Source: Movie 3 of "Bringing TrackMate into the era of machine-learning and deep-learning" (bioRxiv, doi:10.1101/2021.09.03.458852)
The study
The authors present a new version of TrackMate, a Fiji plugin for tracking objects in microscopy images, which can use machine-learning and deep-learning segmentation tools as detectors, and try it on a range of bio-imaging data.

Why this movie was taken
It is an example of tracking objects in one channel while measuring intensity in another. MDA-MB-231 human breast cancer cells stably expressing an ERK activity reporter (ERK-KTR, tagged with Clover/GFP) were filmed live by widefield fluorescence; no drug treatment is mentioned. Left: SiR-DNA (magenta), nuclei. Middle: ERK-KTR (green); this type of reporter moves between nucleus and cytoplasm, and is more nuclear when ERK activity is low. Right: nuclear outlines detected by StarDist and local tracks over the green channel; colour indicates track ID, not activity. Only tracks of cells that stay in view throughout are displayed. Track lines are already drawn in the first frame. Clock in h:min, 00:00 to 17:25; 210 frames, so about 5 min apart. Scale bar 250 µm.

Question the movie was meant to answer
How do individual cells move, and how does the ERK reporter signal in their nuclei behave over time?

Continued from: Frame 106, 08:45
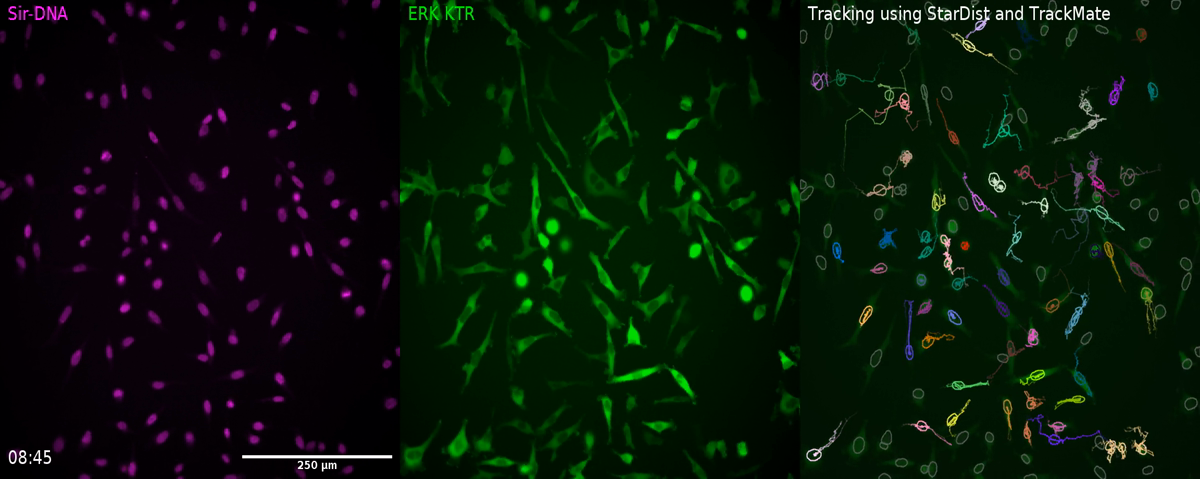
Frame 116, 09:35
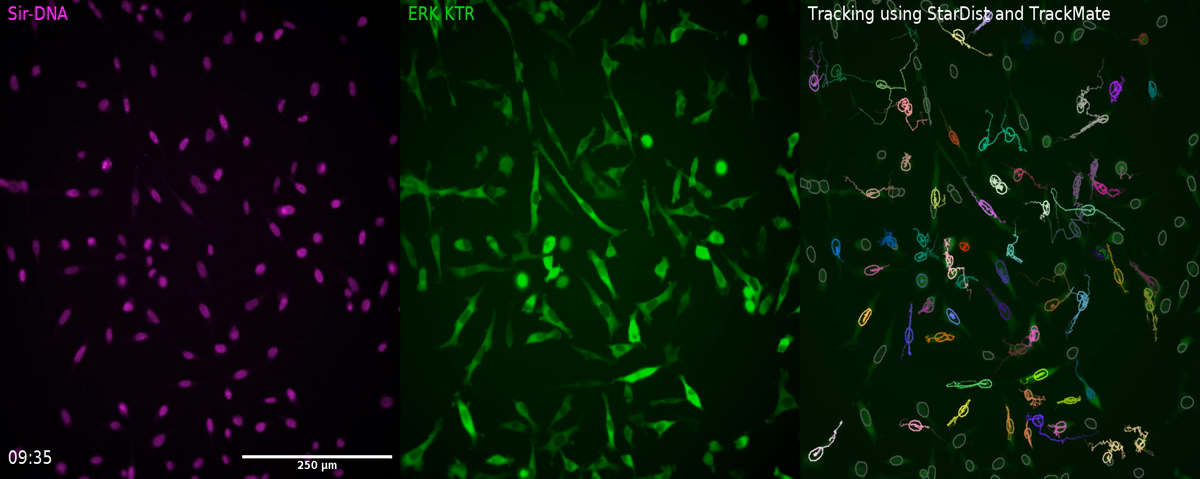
Mitosis continues alongside migration. On the right, the cell that shortened from a spindle and rounded by 08:35 shows its DNA as a narrow bar, a probable metaphase plate, through 09:10. By 09:15 the DNA is in two masses and by 09:20 two touching round daughters replace the cell, only about 45 minutes after rounding. The sphere below the central group remains unsplit.

Two more cells round up between 09:25 and 09:35, in the upper part of the right half. One comes from a bright spindle; the other had a clearly reporter-poor nucleus until 09:25, then becomes a uniformly bright sphere. Mitotic entry, with envelope breakdown mixing the reporter or greater thickness hiding the nucleus, is likelier than a sudden ERK drop, but neither cell has divided.

The sphere above the central daughters turns angular by 09:20, favouring contraction over mitosis. The bright-DNA cell on the right that had rounded by 07:50 likewise becomes wedge-shaped instead of dividing. Spread cells, including the binucleate one, retain dim nuclei, consistent with sustained ERK activity.

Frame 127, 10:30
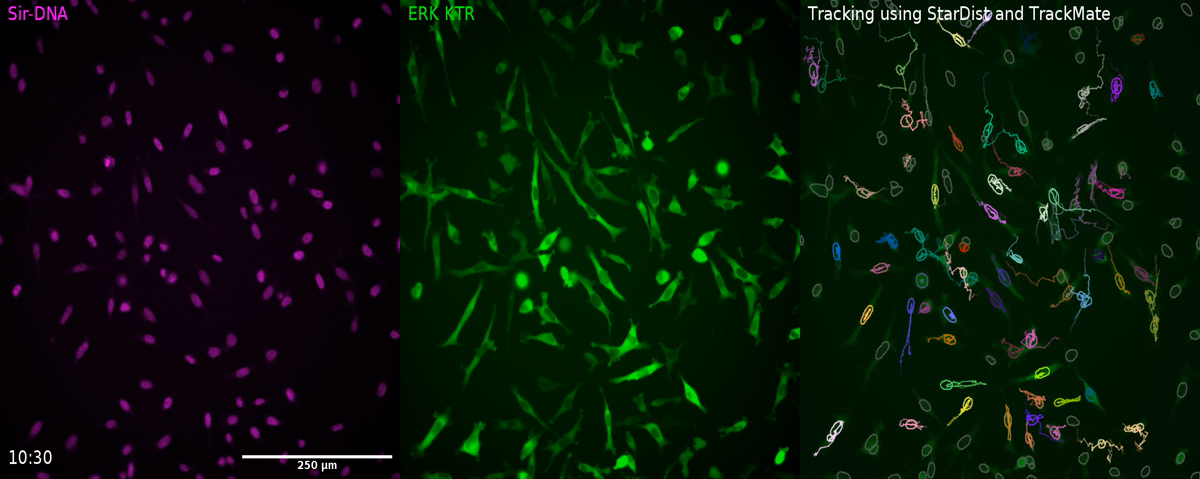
The recently divided cells return to migratory form. On the right, the 09:20 daughters begin to separate by 09:45-09:55. The lower daughter stays round until 10:00, lengthens by 10:10 and is a spindle by 10:20, probably as it rebuilds adhesions. A reporter-poor nucleus is visible by 10:30, consistent with ERK activity after division, though thinning may simply make it readable.

Of the two cells that rounded by 09:35, one has pushed out a stalk by 10:30, favouring contraction; the other remains a smooth sphere. The bright sphere below the central group has now stayed round for nearly three hours, longer than the divisions seen nearby, and its DNA is less compact than two hours earlier, so a stalled mitosis or damage is possible. Above and left of the centre, the cell that re-spread without dividing carries one large, lobed nucleus, as expected if unsegregated chromosomes were repackaged after mitotic slippage.

Between these groups, a compact cell stretches into a spindle by 09:45-10:00, then is nearly round by 10:30. Lower down, a bright spindle contacts a flat neighbour and broadens into a triangle by 10:20. The cell above the central daughters elongates and reveals a dim nucleus, further favouring contraction. No abrupt population-wide ERK shift appears.

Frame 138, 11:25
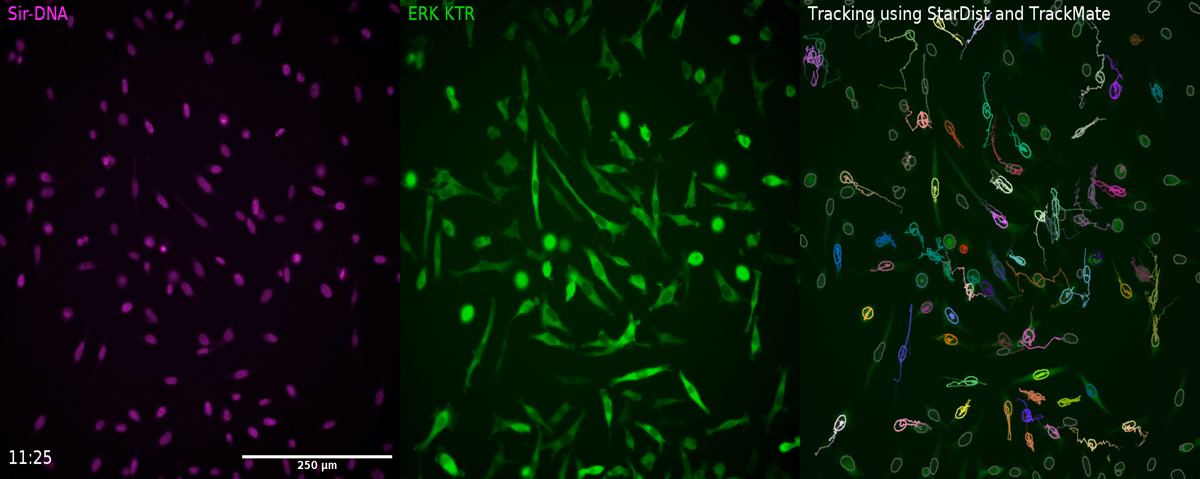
A new wave of rounding passes through the population, and one cell divides. Near the upper left edge, a cell rounds by 10:40, lines its DNA up in a narrow bar, and has two separated DNA masses by 11:15, so it finished within about 35 minutes. Others have not: the central spindle becomes a sphere by 10:50 and stays round to 11:25, as do a spindle on the left, with bar-shaped DNA, and a cell at the far left edge. On the right, another shortens from about 11:00 and is round by 11:20 with bright, narrow DNA.

Above the centre, a spindle shows how the reporter changes at mitotic entry. Its nucleus is reporter-poor until 11:05, fills with reporter at 11:10 while the cell is still elongated, and the cell is round by 11:20. Exclusion is lost before rounding, so thickness alone cannot explain it; early envelope breakdown is likelier than an ERK drop.

One cell rounded by 09:35 is pointed again by 11:25, favouring contraction; the other remains round. The sphere below the central group is unsplit after over three and a half hours, making arrest or damage more plausible. Migrating cells keep dim nuclei, consistent with sustained ERK activity.

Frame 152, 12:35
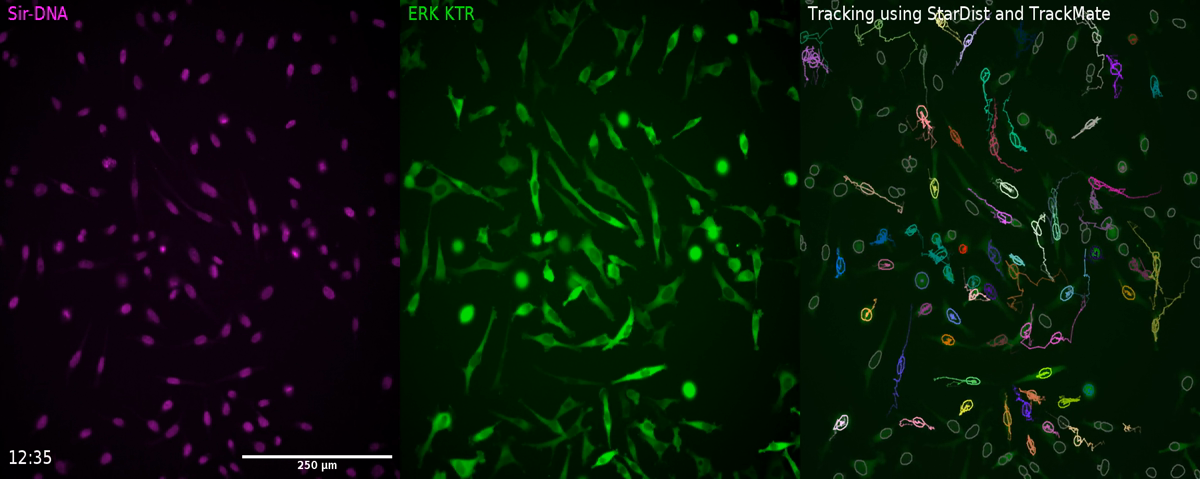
Three cells of the rounding wave now divide, confirming mitosis. At the far left, a sphere round since about 11:00 becomes two daughters by 11:40. The central cell is single at 11:45 and two-lobed by 11:50; its daughters are apart by 12:25. On the right, the round cell with narrow, bright DNA splits in the same five minutes, only about 30 minutes after looking fully round, so the hold before anaphase varies widely here. Its daughters grow angular and pointed by 12:25-12:35, probably as adhesions return.

A bright-DNA cell just left of that pair still has points and a dimmer centre at 11:35, and becomes a smooth sphere by 12:10. The sphere above it stays undivided as a spread neighbour slides against it. Lower down, a bright spindle with a reporter-poor nucleus collapses into an oval between 11:40 and 11:45 and stays there, probably entering mitosis. The bar-shaped DNA of the rounded cell on the left persists, so it is probably held in metaphase.

The sphere below the central group remains undivided after more than four and a half hours, and its DNA has grown dim and broad, unlike a held metaphase. Spread cells keep dim nuclei, consistent with sustained ERK activity.

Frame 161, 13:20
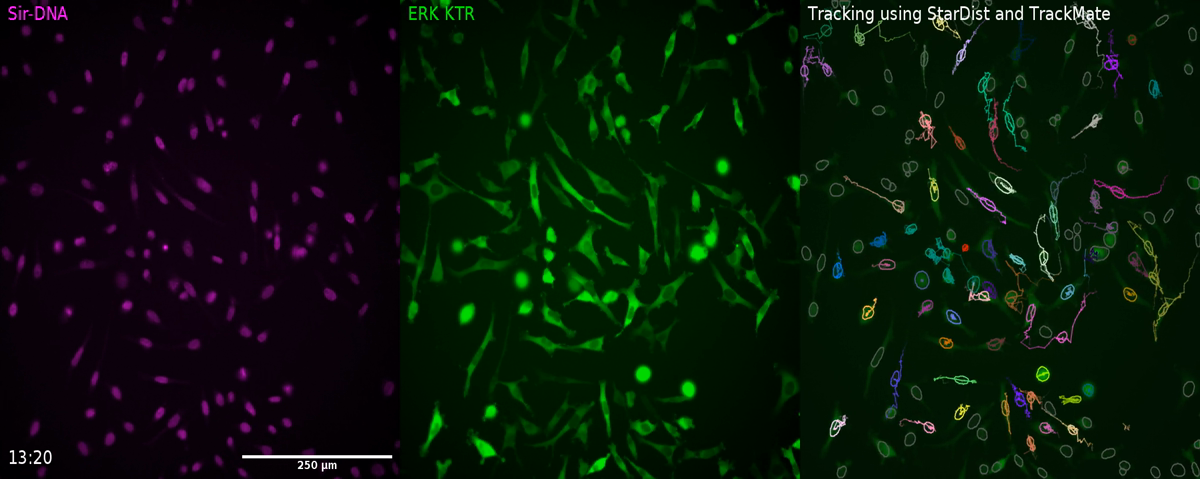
Division, death and migration run side by side. A sphere in the upper centre, round since 11:20 with its DNA in a bar, has two DNA masses by 12:50 and is two-lobed by 12:55, so it divided after about 90 minutes. Its daughters sit slightly apart by 13:20.

The small dim sphere beside the central group, round since 08:10, ends differently. It blurs and swells, then its cytoplasm vanishes between 13:00 and 13:05, leaving only the small, bright DNA mass. Such abrupt loss around shrunken DNA fits death with membrane rupture after a failed mitosis or direct apoptosis.

Two more cells probably enter mitosis: left of the new daughters, a cell with points at 12:50 is round by 13:00, and near the bottom a bright spindle shortens to a wedge by 13:00 and a sphere by 13:10, its DNA compacting. The central daughters are still compact about 90 minutes after division.

The sphere below the central group is unsplit after more than five hours. Right of the centre, a spindle advances, drawing its rear into a long, thin tail, probably still adhered. Its dimmer nucleus, like those of other spread cells, is consistent with ERK staying active.

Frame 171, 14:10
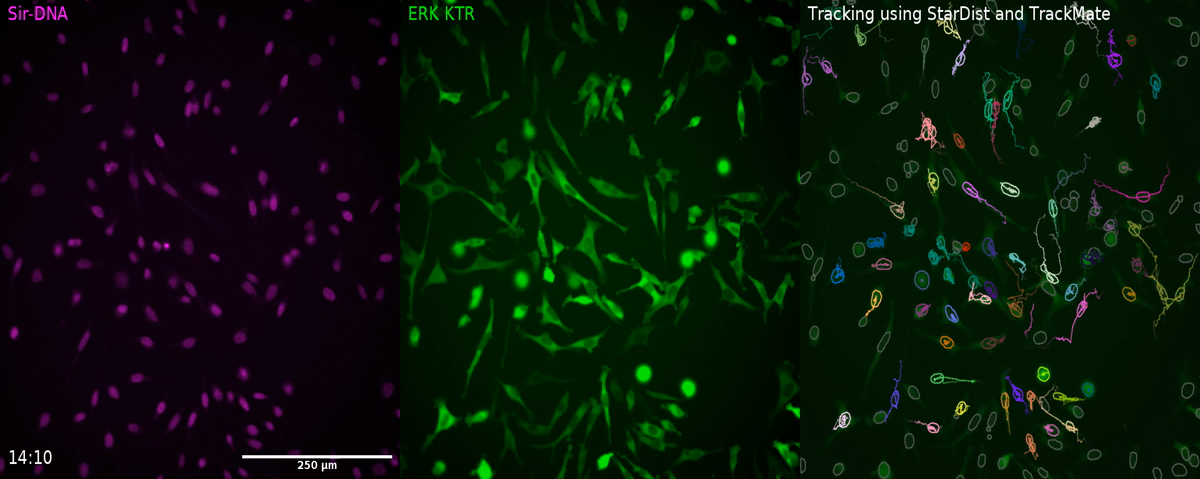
A long-held mitosis on the left ends abnormally while newer daughters return to migration. That cell, round since 10:50 with condensed DNA, loses its shape at 13:35 and pinches off a small lobe. Its DNA stays a single mass in the larger part and loosens by 14:10, and the lobe carries almost none. It has therefore left mitosis after nearly three hours without separating its chromosomes, probably slippage with a misplaced furrow.

The upper-centre daughters drift apart after 13:30; the lower one loses its roundness by 13:45, and both are pointed by 14:00-14:10, about an hour after division, probably as adhesions re-form. The central daughters also become angular, roughly two hours after theirs.

Right of the centre, the spindle's long tail persists until about 13:35 and is gone by 13:45, which fits rear-adhesion release followed by contraction. At the lower edge of the central group, another cell rounds by 13:30 but is angular by 13:55, favouring contraction over mitosis.

The two bright lower spheres remain unsplit, as does the one below the central group after more than six hours; its DNA is now a dim, broad disc, so it has probably left mitosis or is dying. Many spread cells keep reporter-poor nuclei, consistent with sustained ERK activity.

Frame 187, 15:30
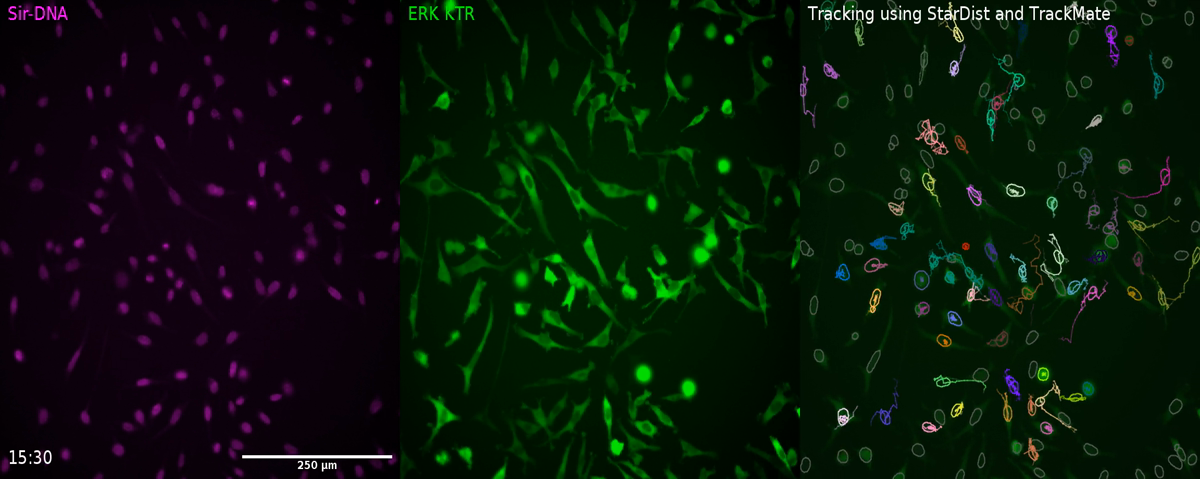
Two rounded cells divide while the population keeps switching between stretched and contracted forms. Left of the upper centre, the cell round since 13:00 is two bodies with separate DNA by 14:15; the daughters then blur, probably lifting off the substrate under a thin neighbour. At the left, a dim sphere round since about 12:50 splits its DNA between 14:20 and 14:30 and is clearly two cells by 15:00. In the upper right, a dim spindle rounds by 14:20-14:40 and its DNA forms a bright bar, probably a metaphase plate.

Right of the central spindles, a slender cell stays stretched until 15:15, then is a bright oval with compact DNA by 15:25. Mitotic entry is likely, but rear release and contraction could round it as quickly. Beside it, a spread cell trails a process over 100 µm long; by 15:05 most of it is gone, probably a released adhesion. Farther up and right, a spindle shortens into a compact, knobbly body by 15:30.

The two bright lower spheres stay unsplit; the DNA bar of the left one has spread out by 14:40, so it may be leaving mitosis undivided. The long central spindles retain reporter-poor nuclei, consistent with sustained ERK activity.

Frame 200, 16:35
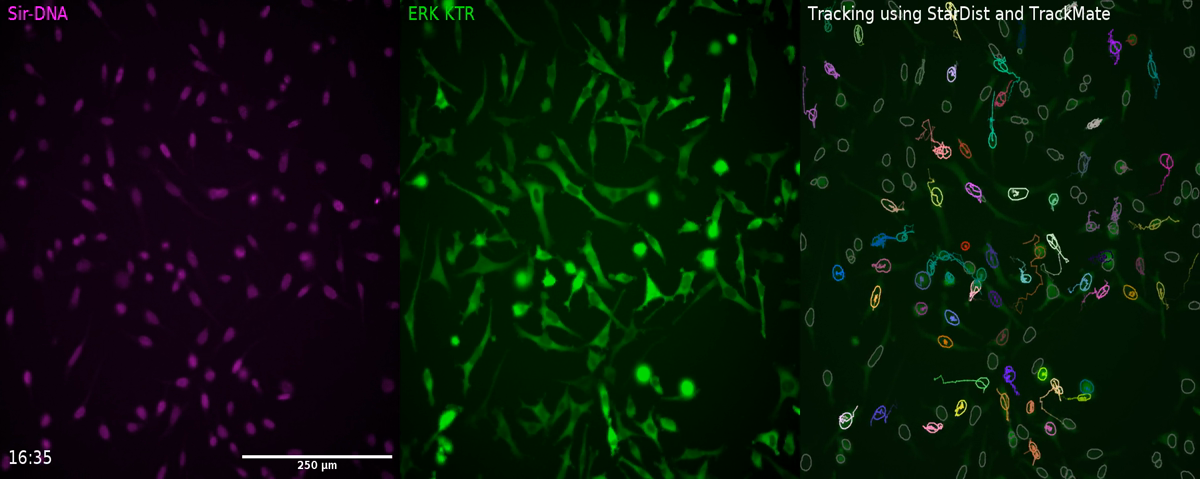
Another cell divides while the population stays migratory. In the upper right, the dim cell with bar-shaped DNA is single at 15:50, two-lobed by 15:55 and holds two DNA masses by 16:00, about 95 minutes after rounding. Its two lobes remain pressed together through 16:35, so abscission is not shown.

Nearby, the knobbly cell re-extends into a spindle by 15:45, shortens again around 16:15 and is slender by 16:35, so its compact form was a contractile phase rather than mitosis or death. Below the central spindles, a bright compact cell advances steadily, covering roughly 70 µm in the hour without stretching out. That makes mitosis unlikely and suggests a contractile, perhaps amoeboid-like, mode of crawling. Two touching spread cells pull apart, with a thin strand spanning the gap around 16:25, probably a slowly released process.

The cell that rounded by 15:25 stays in place as a smooth oval with bright, compact DNA, strengthening the case for mitosis, though it has not split. The two lower spheres also remain undivided, again consistent with prolonged arrest or damage.

The central spindles keep reporter-poor nuclei, consistent with ERK remaining active; contrast is weaker in the binucleate cell than in earlier hours.

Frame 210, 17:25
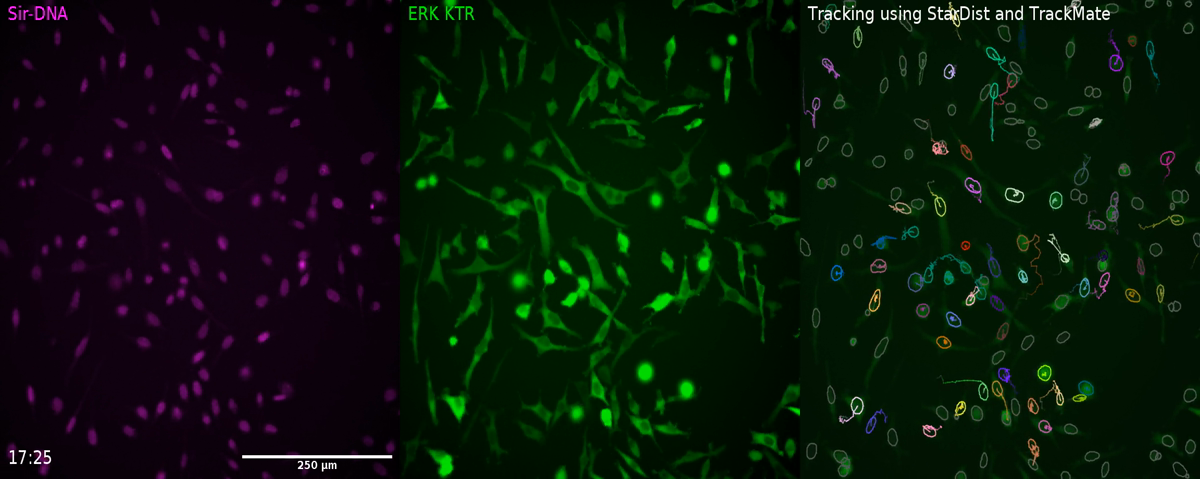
One division appears to undo itself as the movie ends. In the upper right, the pair that furrowed at 15:55 stretches apart by 16:50, then draws back together; from 17:10 a single flattened outline holds two nuclei side by side. The furrow has probably regressed, making a binucleate cell, although two closely overlapping daughters are not excluded.

At the far left, a round cell still single at 17:10 becomes two small touching bodies with separate nuclear outlines by 17:25, so it has probably just divided. Near the bottom, a cell among flat neighbours rounds by 17:10, probably entering mitosis. On the right, a cell round since about 12:10 has strikingly bright DNA by 17:10; condensed chromosomes or a shrinking, dying nucleus could explain this.

Right of the central spindles, a bright triangular cell draws in its corners between 17:00 and 17:15, a contractile phase. The compact crawler becomes two-lobed at 17:15 but keeps one nucleus, favouring cortical contraction over division. The two bright lower spheres remain unsplit after more than four hours.

Most spread cells still exclude reporter from their nuclei, so ERK probably stays active, but the contrast is modestly weaker than in the first ten hours. A partial ERK decline or thicker, narrower cells could explain that.

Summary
These MDA-MB-231 cells crawl individually. They extend protrusions, adhere, then release and contract the rear, so spindle, spread and compact forms interconvert within tens of minutes, as between 01:30 and 02:00. Thin processes sometimes lag behind and release abruptly (13:35-13:45).

Some cells leave this cycle to divide. At least seventeen do, beginning at 02:00, 03:30 and 04:15, two together at 05:20, and later ones at 07:20, 09:15, 11:50, 14:15 and 15:55. Cells that divided waited round for about half an hour to two hours, often with DNA in a metaphase-like bar, then usually cleaved within 5 to 10 minutes. Many daughters respread one to two hours later. Several other rounded cells simply stretched out again, so rounding alone does not identify division.

ERK-KTR stayed depleted from most spread nuclei. From other work, phosphorylation by active ERK causes this exclusion, and the line's KRAS mutation (G13D, PMC9407008), with its BRAF mutation, would favour it.

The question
The movie answers movement clearly but nuclear reporter behaviour only partly. Cells move singly, with stretching, pauses and turns; nuclei shift by a median of about 15 µm in an hour, and the fastest tenth by more than 40 µm. Tracks range from tangled paths around one spot to extended runs.

Most spread cells have reporter-poor nuclei throughout, suggesting sustained ERK activity. In well-separated spread cells the nucleus is about 0.6 as bright as nearby cytoplasm for ten hours and about 0.7 afterwards, a modest weakening. Lower ERK activity or thicker, more crowded cells could cause it. Track colour carries no activity, no intensity traces are shown, and brief pulses could escape. Rounded cells are unreadable for ERK: one spindle's nucleus filled with reporter at 11:10, just before it rounded for mitosis. No link between movement and ERK is established.

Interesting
First, mitosis fails in several ways. One cell stayed round from 01:10 to 07:10, then re-spread undivided with one lobed nucleus, probably slippage. Another left mitosis at 13:35 with its chromosomes unseparated, shedding a lobe. A third rounded at 08:10 and lost its cytoplasm at 13:05, leaving shrunken DNA. Others were still round after four to ten hours. I am confident of these fates, not their cause. SiR-DNA can damage DNA and block G2 (PMC5962532) and, with light, cause anaphase bridges that obstruct cytokinesis, though without lengthening mitosis (PMC10509460). Activated RAS in fibroblasts also promotes slippage, partly through ERK and Mcl1 (PMC4562906). Histone-H2B in place of the dye, less light, and MEK inhibition would separate these.

Second, a large thin cell kept two adjacent nuclei from 00:10 to the end, so binucleation is very likely. The 15:55 division suggests how: its two lobes rejoined by 17:10 into one outline with two nuclei. A membrane label and confocal sections would test this. If the cytoplasm is shared, both nuclei should report the same ERK level.

Third, respreading after division varied: about one to two hours in many pairs, but the 02:00 daughters were still compact some four hours later. Adhesion recovery, loss of contact with the substrate or ERK could set this pace; the link to ERK is only a guess. Paxillin imaging and brief MEK inhibition after cleavage would test these.

